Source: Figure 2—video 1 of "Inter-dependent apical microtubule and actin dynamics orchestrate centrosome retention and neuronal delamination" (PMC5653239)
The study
The authors use live-tissue and super-resolution imaging of the embryonic chick spinal cord (and fixed mouse tissue) to examine how microtubules and actin are organised at the apical end of neuroepithelial cells, and what they do when newborn neurons detach from the ventricular surface.

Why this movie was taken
It is part of the basic description of microtubule behaviour in the apical end-foot, with no drug treatment. Chick neural tubes were electroporated at stage HH10-12, and halved neural tube explants were cultured with the apical surface facing the glass, so cells are seen en face. Green is EB3-GFP, which marks the growing plus ends of microtubules (seen as comets); red is PACT-TagRFP, which labels the centrosome. Single panel, both channels merged. Each frame is a maximum intensity projection of deconvolved wide-field sections (5-8 planes, 0.5 µm apart). Frames were acquired every 2.2 s; the printed clock runs from 0 to 66 s. No scale bar is visible in the frames shown.

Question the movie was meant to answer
Where do growing microtubule ends appear in the apical end-foot, and what paths do they take relative to the centrosome?

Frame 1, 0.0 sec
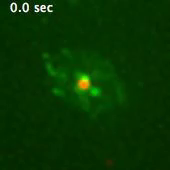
This is the apical end-foot of a chick neuroepithelial cell, the small tip by which this elongated progenitor meets the ventricle, seen face-on. In such cells, adherens junctions backed by an actin cable ring the end-foot and hold it to its neighbours, while the centrosome sits just under the apical membrane, usually as the base of a primary cilium. EB3 binds the freshly added tubulin at a growing microtubule's plus end and leaves as that lattice matures, so each comet reports active polymerisation rather than the whole microtubule. The movie asks whether these ends grow out from the centrosome, along the junctional rim, or both.

At the start, PACT marks one compact centrosome near the middle of the end-foot, whose outline is faintly filled by unbound EB3. Two intense EB3 patches lie against or close to it, perhaps microtubules starting to grow there, though EB3 can also concentrate at centrosomes without marking growth. Dimmer, elongated EB3 signals lie toward one side of the periphery, and a faint arc follows the opposite edge, so growing ends probably already occupy both central and peripheral regions. One frame cannot give their direction, and projection may shorten microtubules growing basally into spots.

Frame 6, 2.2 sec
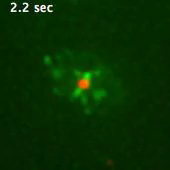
Microtubules now appear to be growing out from the centrosome in several directions at once, as expected if it acts as the end-foot's main organising centre. The PACT-marked centrosome has stayed in place while short EB3 streaks have appeared around it, several pointing away from it like spokes. The bright EB3 patch beside it has shifted slightly outward and overlaps PACT less. The other patch has also moved away and broadened, perhaps because two neighbouring plus ends are diverging. This makes growing ends a better explanation for those two patches than EB3 held at the centrosome.

Near the junctional rim, the elongated EB3 signal has given way to separate spots, and the opposite arc has largely faded. EB3 soon leaves a plus end that stops growing, so turnover could explain this, but ends leaving the imaged planes could too. At one frame per 2.2 s, I cannot link each rim spot to an earlier comet, so their direction of travel remains open.

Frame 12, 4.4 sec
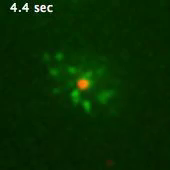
Microtubules keep growing away from the centrosome, and most of the streaks in the last frame now have plausible successors farther out. On nearly every side of the stationary PACT spot, the nearest EB3 comets have shifted outward, typically by about half that spot's width or less, leaving clearer gaps behind them. The broad patch has moved outward and lengthened toward the periphery, still consistent with two plus ends travelling close together. This strengthens the case for radial growth from the centrosome, although each link rests on one 2.2 s step.

The brightest comet beside the centrosome has dimmed while barely advancing, so that end may have paused or tilted basally. More EB3 now overlaps PACT, perhaps because new microtubules are starting there.

Nearer the rim, EB3 spots persist, one brighter and another fainter, with only small shifts. None yet shows a clear run along the junctions; slow growth, growth toward or away from the surface, or replacement by new comets could all explain this.

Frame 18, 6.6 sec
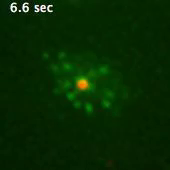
Growing microtubules keep spreading out from the centrosome, and two merged EB3 signals have resolved into separate ends. The broad patch has become two comets on diverging paths, supporting the earlier guess that it held two plus ends. On another side, the elongated signal close to the centrosome has also given way to two spots, both farther out, so it probably held two ends as well. Comets on other sides have also advanced by up to about half the PACT spot's width, though one has barely moved.

The end that had dimmed beside the centrosome has faded again, to about a third of its brightness at 2.2 s, leaving only a faint streak that reaches slightly farther out. Slowed growth, basal tilting or loss of the end all remain possible for it.

EB3 again overlaps one edge of the stationary PACT spot, which fits continued microtubule initiation there, but could be EB3 bound at the centrosome.

Farther out, several EB3 spots have dimmed with little outward progress, perhaps as growth slows or stops near the junctions. One seems displaced sideways, a hint of growth along the rim, but replacement by another comet is equally possible.

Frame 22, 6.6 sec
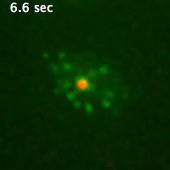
The microtubules show no new growth here because no biological time has passed: the clock still reads 6.6 s, and every EB3 comet, along with the PACT-marked centrosome, sits exactly where it did. This is the same acquisition shown again, so the stillness does not mean that plus ends have paused, and the persistence of the dim spots near the rim says nothing about how stable they are.

The readings from the last note therefore stand untested. Radial growth from the centrosome remains the best-supported behaviour, while slowing near the junctions and sideways growth along the rim are still guesses that need the next 2.2 s step.

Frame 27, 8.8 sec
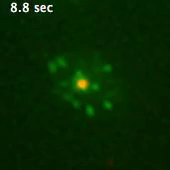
The centrosome now appears to be launching a fresh round of microtubules while the earlier set keeps growing outward. EB3 that overlapped one edge of the PACT spot has become a short projection from it, and a distinct comet has brightened on another side, where only a faint signal lay before. Two sites of emerging EB3 favour new growth over EB3 simply held at the centrosome, although EB3 over PACT itself has also risen, so some may be bound there.

Several older comets have moved farther out, one by roughly half the PACT spot's width and others by less. Others have dimmed partway to the rim, consistent with growth stopping or the ends leaving the imaged planes.

The two outermost spots on one side have almost vanished, while two brighter comets occupy the region just inside them, probably later ends following similar routes. The sideways movement suggested earlier gains no support, since no comet clearly runs along the junctions.

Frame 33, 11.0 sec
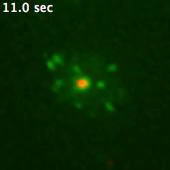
The microtubules that had just emerged at the centrosome are now clearly growing away from it, supporting new growth there. The short EB3 projection has become a comet with a faint trail back toward PACT, and the comet on another side has also moved outward; each advanced by about half the PACT spot's width. EB3 over PACT has fallen and shifted toward one edge, behind that second comet. Ends leaving the centrosome would explain this, and another may be starting at that edge, though fluctuating bound EB3 remains possible.

Farther out, the neighbouring pair continues outward at unequal rates, as expected if they are later ends following similar routes, and other comets advance by varying amounts. One bright comet near the rim has almost vanished within this 2.2 s step, so its growth probably stopped, perhaps at the junctional cortex, unless it turned basally out of the imaged planes. No comet clearly turns to run along the junctions.

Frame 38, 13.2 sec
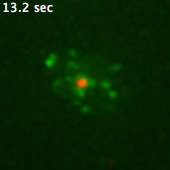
The centrosome appears to be sending out another round of microtubules. EB3 over PACT has fallen again, while short EB3 projections now protrude from two of its edges. One lies where EB3 had gathered 2.2 s ago, directly behind an earlier comet, so growth starting there now looks likelier than fluctuating bound EB3. That earlier comet has meanwhile advanced by about half the PACT spot's width, suggesting successive ends can follow nearly the same route.

Near the rim, the neighbouring pair has closed up because the trailing end moved farther than its leader, which may be slowing as it nears the junctions. Another bright peripheral comet has almost disappeared, and others have dimmed, consistent with growth ending or ends leaving the imaged planes.

Several spots partway out lack an obvious predecessor. Linking them to earlier comets would require unusually large or sideways jumps, so they may have risen from deeper planes or resumed growth away from the centrosome. Travel along the junctions remains unproven.

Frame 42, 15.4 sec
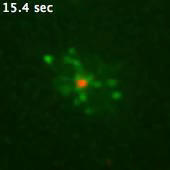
The microtubules that had just emerged from the centrosome are growing away from it, so both short EB3 projections of the last frame mark genuine new growth. Each is now a separate comet, one having advanced by about three quarters of the PACT spot's width and the other by somewhat more than half. The first still follows an earlier comet outward along almost the same line, further support for successive ends sharing a route. A third EB3 projection now leaves another edge of PACT, probably the next microtubule starting.

On one side, a bent EB3 streak links the centrosome region to two spots partway out. The farther spot fits outward growth of an earlier comet. The nearer one would need an unusually large jump, so several ends strung along nearby paths are likelier than one fast microtubule.

Near the rim, the close pair has become one bright spot that moved little, through overlap or loss of one end, and another peripheral comet has vanished. No end clearly runs along the junctions.

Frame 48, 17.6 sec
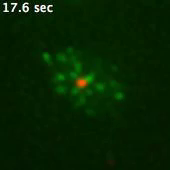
The centrosome appears to be launching microtubules on several sides at nearly the same time. The third EB3 projection has brightened and lengthened while still reaching back to PACT, supporting growth there. Small EB3 spots now lie close to three other edges as EB3 over PACT falls, probably newly departing ends, though they could have risen from deeper planes.

The bent streak has separated into spots on nearby paths, supporting the idea of several ends strung together. The farthest advanced by about half the PACT spot's width, with another close behind the group. On an adjacent side, diffuse EB3 has given way to two distinct comets, perhaps ends coming into the imaged planes or gaining EB3.

Toward the rim, comets advance more modestly and several dim, consistent with growth slowing. The merged bright spot has dimmed and stretched somewhat obliquely to its radial path. That could mean one end bending near the junctions or two overlapping ends, and it does not yet show travel along them.

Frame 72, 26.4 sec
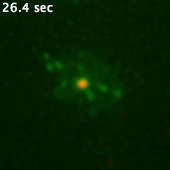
The centrosome keeps feeding microtubules onto recurring routes, but far fewer growing ends are visible now: clearly resolved comets outside PACT have fallen from about 13 to 7. EB3 comets can be followed for longer: one heading to one side advanced steadily outward over the full 8.8 s, by about half of the PACT spot's width per 2.2 s, and a new comet now follows on its path. On another side, an end slowed over successive steps and vanished while a later one started behind it. A third advanced little before disappearing, favouring slowing before growth ends, although basal turning remains possible.

EB3 over PACT rose and stayed high as a new comet left an edge, so much may be bound there or mark ends growing basally. The diffuse EB3 across the end-foot did not rise as comets were lost, so it gives no sign of a large release of protein from plus ends.

The oblique rim spot faded almost in place, and a later streak there condensed to one spot, so growth along the junctions remains unproven.

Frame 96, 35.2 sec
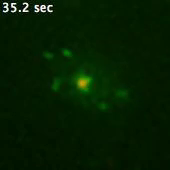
The centrosome first sends ends outward, then gathers EB3 for what looks like another round of microtubule growth. EB3 over PACT fell as a comet left one edge, then rose again, now with short projections. The cloud of EB3 is therefore probably ends starting, though some may be bound. Resolved comets remain few away from the centrosome.

The comet that had just left PACT grew about 0.7 to 0.9 of that spot's width per 2.2 s, slowed to less than half, then stalled and dimmed in place, favouring growth arrest over movement out of the imaged planes. On two other sides, trailing ends closed on slower leaders; one pair now forms a streak across its radial path, possibly just overlap.

Another comet followed a smoothly curving path, bending sideways as it came within about half of PACT's width of the end-foot outline, while brightening. This is the best evidence yet that an end can turn toward the rim's direction, but not that it runs along the junctions.

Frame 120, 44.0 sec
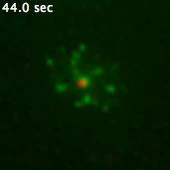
The centrosome launches a burst of microtubules on several sides within a few seconds, ending the spell of sparse growth. The EB3 cloud over PACT fell over about 4 s as it drew out into projections, which separated into outgoing comets. That cloud was therefore probably mostly ends starting, rather than bound EB3. On at least four sides, comets then advanced about 0.5 to 0.9 of PACT's width per 2.2 s. Another steadily shortened its steps towards the periphery, favouring slowing of growth, though basal tilting is possible. Several ends followed one another on that route, and a faint EB3 trail at PACT suggests more are leaving.

Before the burst spread, most older peripheral ends dimmed nearly in place, including the streak lying across its radial path, which supports growth arrest. The end that had curved crept forward and faded, so it gave no sign of running along the junctions. One bright spot near the rim now has no secure predecessor.

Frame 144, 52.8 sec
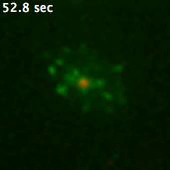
The centrosome starts another round of microtubules, while two growing ends appear to follow the end-foot's nearest edge. EB3 rises over PACT, gathers at one edge, then falls as patches appear on that side, probably new ends leaving. On another side, a comet born beside PACT advances about 0.4 to 0.8 of PACT's width per 2.2 s, behind an older end whose steps shorten from about 0.9 to 0.3 before it dims, with a third comet following. Another end stops and fades almost in place, so slowing before growth arrest now recurs on several routes.

The end-foot outline lies much closer to the centrosome on one side than toward its corners, and that is where growth turns sideways. One end of the earlier burst grew outward until it met this edge at about 46 s; its EB3 then stretched along the edge and moved along it toward a corner. A neighbouring comet also shifted round at nearly constant distance from the centrosome, close inside the same edge. Earlier notes therefore underrated growth along the rim. Both final steps are unusually long, about 1.1 to 1.2 PACT widths, so replacement by other ends remains possible, and no junction marker shows whether the ends ride the junctions themselves.

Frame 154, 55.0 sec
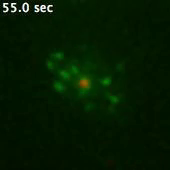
The centrosome's newest microtubules are now growing outward. The diffuse EB3 patch beside PACT has given way to a distinct comet most of PACT's width farther out, and a neighbouring end advanced more modestly, supporting the earlier reading of that patch as new ends leaving. On the opposite side, two comets advanced about 0.7 to 0.8 of PACT's width. A small EB3 projection at another edge of PACT may be the next end starting.

Growth is not purely radial. Three neighbouring comets all shift in the same sense around the stationary centrosome, one mostly sideways and two obliquely outward, by about 0.5 to 0.8 of PACT's width. The mostly sideways one and one of the oblique ones lie at the end-foot's near edge and continue along it, now at ordinary step lengths, which makes growth guided by that edge likelier than replacement. The filaments could also be pushed sideways together.

Elsewhere, an outer end dimmed with little advance, again suggesting growth arrest, and other faint peripheral signals disappeared. The edge is not labelled, so contact with the junctions remains an inference.

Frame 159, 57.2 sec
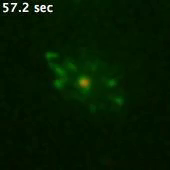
The centrosome keeps its earlier microtubules growing outward while EB3 gathers over PACT, strongest at one edge, probably as another set of ends starts. The small projection noted at PACT's other edge has not separated, so whether it marks an emerging end remains open. Two comets on one side advanced by a little over half of PACT's width while dimming, and two on the opposite side moved about 0.6 to 0.9 outward, close to radially.

The comet at the end-foot's near edge moved only about a third of PACT's width, almost exactly along that edge and so at constant distance from the centrosome. The filaments no longer look pushed round together, so this end is probably following the edge by itself.

Farther along the same edge, where it runs into a corner of the end-foot, two comets have given way to one bright streak. One of them had been moving along the edge and has probably arrived there as the other faded, though the second may instead have moved up to join it. Faint peripheral ends on the other side have vanished.

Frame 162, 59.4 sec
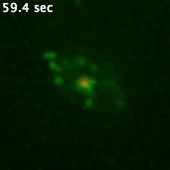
The centrosome now begins releasing the EB3 that gathered over PACT, as microtubules appear to emerge on several sides. EB3 extends beyond two edges of PACT, with a short projection at one and a broader patch at the other, so the gathering probably marked ends starting. Beyond the broad patch lies a comet more than two PACT widths out. It could be the earlier projection, but that needs a jump of more than a full width, so an end rising from deeper is equally plausible.

From the short projection, a faint EB3 line has appeared that runs outward and then bends near the periphery toward the slowed comet there. It is probably a microtubule weakly decorated along its length and bent as it meets the rim, though a fold of the end-foot edge could look similar.

On the opposite side, one comet grew outward by nearly PACT's full width toward the corner, while its neighbour took another step of about a third along the near edge. This repeated step supports an end guided by the edge, or a single filament swinging. The streak at the corner barely advanced.

On the projection's side, one comet nearly vanished after advancing normally 2.2 s earlier and another slowed and dimmed, so growth may stop abruptly as well as gradually, unless the first turned basally.

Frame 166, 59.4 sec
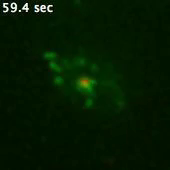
The microtubules show no further growth here because no biological time has passed: the clock still reads 59.4 s, and every EB3 comet keeps the same place, shape and brightness relative to the stationary PACT-marked centrosome. This is one acquisition held on screen, so the stillness is not a pause in polymerisation, and the unchanged streak near the rim says nothing about whether that end has stalled.

The open questions therefore stay as they were. If the short EB3 projection and the broader patch at PACT's edges are new plus ends, they should separate outward in the next 2.2 s step, whereas EB3 bound at the centrosome should stay put. The same step should show whether the sideways-moving comet keeps a constant distance from the centrosome, and whether the comet beyond the broad patch advances at an ordinary rate.

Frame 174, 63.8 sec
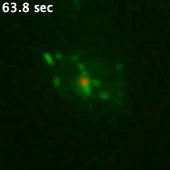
The centrosome releases one set of microtubules and immediately begins another. Within 2.2 s the EB3 over PACT falls and the broad patch yields a comet, which then advances most of PACT's width in one step, confirming a new end. The short projection separates more slowly. By 63.8 s a bright EB3 wedge protrudes from PACT's edge, probably the next end starting, and two spots in line leave another edge, too far out for one end, so likely several.

The comet beyond the former broad patch advances about half of PACT's width, then almost vanishes in one step, supporting abrupt loss of growth unless it turned basally. At the corner of the end-foot, the oblique streak fades while a trailing end moves into its place with shortening steps.

The comet on the near edge took one more step along it by 61.6 s, dimming as it neared the corner streak. Since 55.0 s it has moved more than one PACT width along this edge, the longest such run at ordinary step lengths so far. At 63.8 s it is no longer distinct, while a spot lies back along the edge. A growing end cannot reverse, so that spot is probably another end, unless one filament swung out and back. The movement follows the rim; whether it follows the junctions is not shown.

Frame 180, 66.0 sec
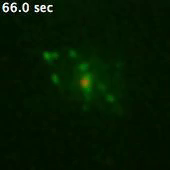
The centrosome keeps seeding outward growth to the end of the movie, although one nascent end does not develop as I predicted. The bright EB3 wedge beside PACT dims into a faint extension rather than a distinct comet, so that end may have slowed, tilted basally or started only weakly. EB3 instead gathers at PACT's opposite edge, perhaps the next start. Beyond it, the two spots in line give way to one broad spot, probably because the inner end caught its slower leader. Two comets on another side advance about 0.8 to 0.9 of PACT's width, one while dimming.

At the corner, the oblique streak condenses and a neighbouring end moves up beside it. The spot on the near edge shifts along that edge by about half of PACT's width and lies lengthwise to it, repeating the direction of the earlier comet there. A second end guided by the edge would explain this, and so would a bending filament.

Over 66 s, this end-foot shows mostly centrosome-derived, roughly radial growth that often slows or stops peripherally. Where the outline lies close to the centrosome, some EB3 signals turn and continue along the edge toward a corner, although without a junction label this cannot be placed on the junctions themselves.

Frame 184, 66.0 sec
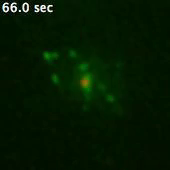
The microtubules show no further growth because this is the movie's last acquisition held on screen: the clock still reads 66.0 s, and every EB3 comet keeps its position and shape around the stationary PACT-marked centrosome. The stillness is therefore neither a pause in polymerisation nor evidence that the ends near the rim have stalled.

Several questions stay open. The EB3 gathered at one edge of PACT could be the next end starting or protein bound at the centrosome, and only outward separation would tell them apart. The faint extension on the opposite edge could still become a comet or be lost, and the spot on the near edge could go on along it or stop. The conclusion of the last note stands for this single end-foot: growth mostly from the centrosome outward, with a few ends apparently continuing along the near edge, and no marker to show whether they run on the junctions.

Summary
The centrosome of this chick neuroepithelial end-foot acts as a microtubule-organising centre. It stays near the middle while EB3-marked plus ends leave it on several sides and grow toward the rim. At 0-2.2 s, EB3 patches beside PACT resolve into short, outward-pointing comets. From 8.8 to 17.6 s, EB3 projections separate from PACT as new comets, some following earlier ends along nearly the same line. Visible growth thins around 26.4 s, then several ends leave within seconds before 44.0 s, and further rounds follow to 66.0 s. Of 185 comet steps linked between acquisitions, 93% led outward. The median step was about half of PACT's width per 2.2 s, shortening from about 0.6 in the interior to under 0.4 near the outline, where ends often fade, probably as growth stops, though some may turn basally. From about 46 s, two ends at the end-foot's near edge appear to turn and continue along it toward a corner. In other cells, cortical dynein pulling on such arrays mainly centres the centrosome, with pushing by growing ends contributing (PMC7348834); this movie tests neither role.

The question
The movie answers this for most ends. Growing ends first appear at the centrosome and travel roughly radially outward. The best evidence is the separation of projections from PACT at 8.8-15.4 s, the burst ending at 44.0 s and the comet leaving at 59.4-63.8 s. Paths change only at the rim: sideways movement dominates about half of the linked steps closest to the outline but fewer than a fifth elsewhere. One end can be followed from the centrosome to the near edge (39.6-46.2 s) and then, with one long step, along it to the corner by 57.2 s. Another moves more than one PACT width along the same edge at 55.0-61.6 s. A comet curving before 35.2 s and a bent EB3 line at 59.4 s fit ends deflected at the rim. In the study's companion movie with labelled actin, comets move along the end-foot rim for many successive frames, so such runs are real in this tissue. Here the junctions are unlabelled, some ends appear near the rim without secure predecessors, and long steps allow replacement by other ends. Projection, 2.2 s sampling and a single cell limit the answer.

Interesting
EB3 occupies the most distant corner of the end-foot in 27 of 31 acquisitions, with successive ends slowing there at nearly the same distance from the centrosome. This could be a capture or stalling site, perhaps a tricellular junction, or simply where a narrow corner gathers ends. The recurrence is certain; its cause is a guess. A junction marker with faster, longer imaging of many cells would test it.

EB3 at the centrosome peaks at about 8.8, 24, 35, 50 and 59 s, and falls after each peak as ends leave. Initiation may come in pulses every 9-15 s, or independent starts may cluster by chance; in 31 acquisitions the rhythm is not clearly distinguishable from random fluctuation. Confidence is low. EB3 also localises to centriolar satellites in other cells (PMC4518901), so not all of it need mark growth. Longer imaging of departure times with labelled γ-tubulin could distinguish these.

Several ends slow before fading near the rim, while a few turn along it. Cortical resistance, crowding or regulated growth arrest could explain the slowing, as could basal tilting; the angle at which an end meets the edge might decide between stopping and turning. Slowing is well supported, but its cause is unknown. Fast three-dimensional imaging with whole-microtubule and actin labels would separate arrest from tilting, and local actin disruption could test for a barrier or guide.

